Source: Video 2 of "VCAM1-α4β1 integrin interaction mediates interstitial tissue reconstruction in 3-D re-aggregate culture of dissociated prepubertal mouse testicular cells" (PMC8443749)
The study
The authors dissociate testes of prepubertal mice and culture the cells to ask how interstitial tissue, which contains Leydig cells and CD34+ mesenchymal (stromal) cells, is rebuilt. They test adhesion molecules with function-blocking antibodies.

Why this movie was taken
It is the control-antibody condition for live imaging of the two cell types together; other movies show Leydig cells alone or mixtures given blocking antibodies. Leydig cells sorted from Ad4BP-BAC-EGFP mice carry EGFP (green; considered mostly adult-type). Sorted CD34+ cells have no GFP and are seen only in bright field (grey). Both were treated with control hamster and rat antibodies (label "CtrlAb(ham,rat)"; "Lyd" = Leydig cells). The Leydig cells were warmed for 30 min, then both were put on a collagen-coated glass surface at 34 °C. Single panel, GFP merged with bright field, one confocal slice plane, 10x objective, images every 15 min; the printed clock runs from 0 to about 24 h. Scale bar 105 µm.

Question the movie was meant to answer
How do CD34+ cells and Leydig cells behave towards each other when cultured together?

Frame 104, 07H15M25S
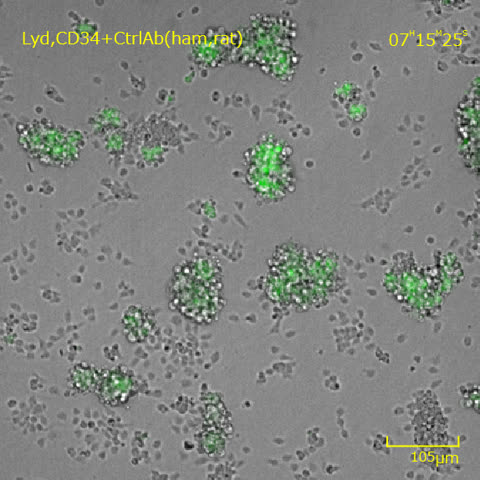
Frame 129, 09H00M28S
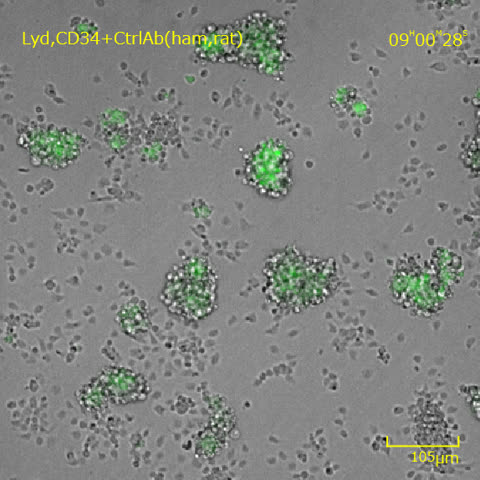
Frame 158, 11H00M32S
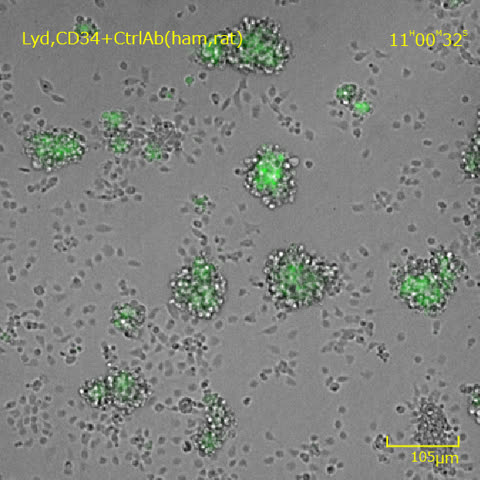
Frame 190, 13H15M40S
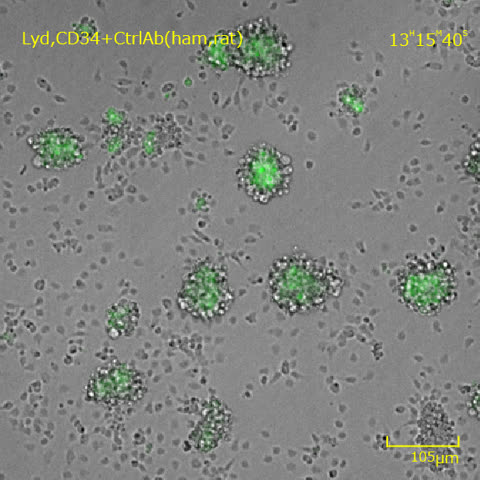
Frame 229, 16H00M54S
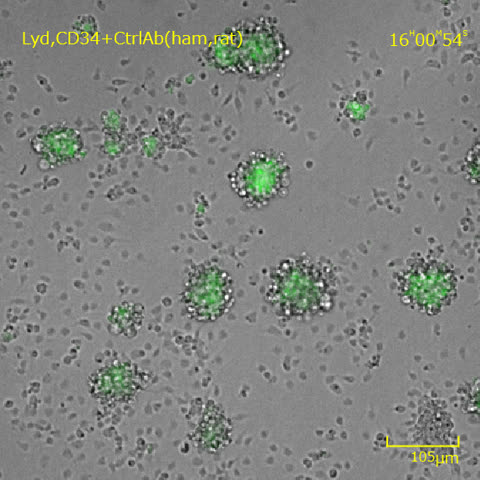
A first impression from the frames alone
Two possible causes of the core-rim pattern: a low optical slice through rounding spheres in large aggregates, real sorting in the small pair. Seen: in the largest aggregate EGFP covers nearly the whole outline at the start, but only a central disc from about 11 h, as the mass rounds. Bright field still shows the full outline. Inference: a confocal slice near the base of a taller, rounder mass would light only a central disc inside a wider bright-field silhouette, giving an apparent EGFP-poor rim without any sorting. This would also fit the rims in the Leydig-only control and the fall in in-plane EGFP. The small upper-right pair is the better test: it is low, and after it merges near 12 h distinct dark cells surround one EGFP core until 24 h. That case is harder to explain by slice height and is the movie's best candidate for genuine Leydig-inside sorting.

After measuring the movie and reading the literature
Dark rims are probably not just slice height
As clumps of green Leydig cells and unlabelled stromal cells round up, the green shrinks to a core inside a dark rim; slice height alone is a doubtful explanation though not excluded, and because a rim also forms in the one movie without added stromal cells, the rim by itself does not show that stromal cells have wrapped the Leydig cells.

The deciding tests, the raw z-stacks and markers for CD34 and cell death, cannot be run from these files, and one test I relied on did not discriminate in the main movie.

What is seen: sorted Leydig cells (EGFP) and unlabelled CD34+ cells form loose clumps that contract into balls while the green retreats to a core. The median EGFP-poor rim grows from 4.3 um (n=4) to 14.4 um (n=9) over 24 h, and the outer-to-inner EGFP ratio falls in 4 of 4 large aggregates followed. The single small pair merges at 11-13 h and ends ringed by dark cells, some of which touched it earlier.

The first reader suggested slice height for large clumps and true sorting for the small pair. Three tests bear on slice height. First, a focus change in Video 3: dish cells change appearance and EGFP brightens fourfold, yet 6 of 7 green cores change radius by 1.4 um or less; one dim core changed by 4.7. This is one event of unknown size. Second, the Leydig-only movie is a 20-um projection, yet rims exceed what a sphere would allow in 3 of 4 aggregates; the fourth fits geometry. Third, rim width scales with radius over 18 aggregates better than a fixed slice when three movies are pooled (149 against 308), but in main alone the two tie, and with a stricter mask the slice wins. Slice height is therefore doubtful as the main cause, not excluded.

The Leydig-only movie also weakens the sorting reading. With no CD34+ cells added, 5 of 5 measured aggregates have a rim at 24 h, and two isolated small clusters have dark neighbours, though these had them from the start. Isolated clusters under integrin antibody had few (n=3), which leaves room for CD34+ cells. Whole-frame green falls to 0.37 of start with and 0.40 without CD34+ cells, comparing a slice with a projection. My reading, about 0.6, is an at least partly real EGFP-poor zone of mixed origin; the cause and the identity of its cells are inferred.

The paper already reports Leydig cells inside and CD34+ cells outside (Fig 4), and core-shell sorting is known elsewhere with markers (PMC4448751). In the passages read it does not mention that its own Leydig-only control forms a rim. The authors recorded stacks every 2 um through 20 um and could check. This is a useful caution about reading the rim, of modest biological interest.

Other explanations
These overlap, so figures are for each as the main cause.
A. Low slice through a rounding sphere (reader's first cause). For: rim widens with size; ties with or beats the proportional fit in main; beats a constant shell pooled (308 against 615). Against: the Video 3 focus change, rims in a projection, pooled fit. About 0.25; a minor contribution is likely.
B. Sorted CD34+ cells only (authors' reading). For: CD34+ cells lack EGFP, round cells sit at the edge in Fig S3, the paper counts cells entering. Against: rims in 5 of 5 Leydig-only aggregates. About 0.15.
C. Outer Leydig cells that dimmed or died, predominating in the mixed cultures too. For: Video 1; similar green loss in 4 of 4 24-h movies. Against: sort gate took EGFP-high cells; no viability marker; CD34+ cells are seen beside aggregates. About 0.25, part of my mixed explanation.
D. Bleaching or display scaling: explains dimming, not readily a rim normalised to its own interior. About 0.05.
SMALL PAIR as sorting (reader's second cause): compatible, n=1. Two isolated small Leydig-only clusters also have dark neighbours (0.81, 0.94 at frame 346). Against my use of them: Video 1's bright field is darker and their coverage was already high at frame 1 (0.69, 0.88). Isolated clusters under integrin antibody had 0.00-0.19 at frame 346 (n=3), so dark neighbours are not universal; that fits a role for CD34+ cells or a local density difference.

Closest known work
Nearest: PMC8443749 (opened, source) reports the same core and rim as sorting. What is left as new is small: the rim measurement, the imperfect focus and projection tests, and the point that the LC-only control also has a rim. PMC9455925 (passages opened, 2022 review) repeats LCs inside and CD34+ outside from slice snapshots, no height test in passages read. PMC4448751 (passages opened): enteric neurons sort to the core and crest cells to the shell by 18 h, identified with markers; same kind of pattern, different cells, identity shown there and not here. PMC4909318, PMC3925315, PMC7788919, PMC5708723: search abstracts only, not opened; optical attenuation in spheroids, adhesion-based sorting, earlier testis re-aggregates.

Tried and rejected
Patchy core threshold and smoothed-core coverage: coverage in main went 0.45 to 0.36, little change, which is weak support for a shrinking core; depth from the edge was used instead. Bright-field polarity of rim cells as a height gauge: unrelated to R (Spearman -0.08), so it supports neither view. Pre-merger small-pair masks rejected. Automatic masks in Video 3 merge neighbours, so fixed boxes were used. My first size-fit argument, that proportional width favours a real shell, was cut back: it holds pooled but not in main alone. Small-cluster coverage did not rise clearly with time in main (0.51, 0.63, 0.50, 0.52, 0.57).

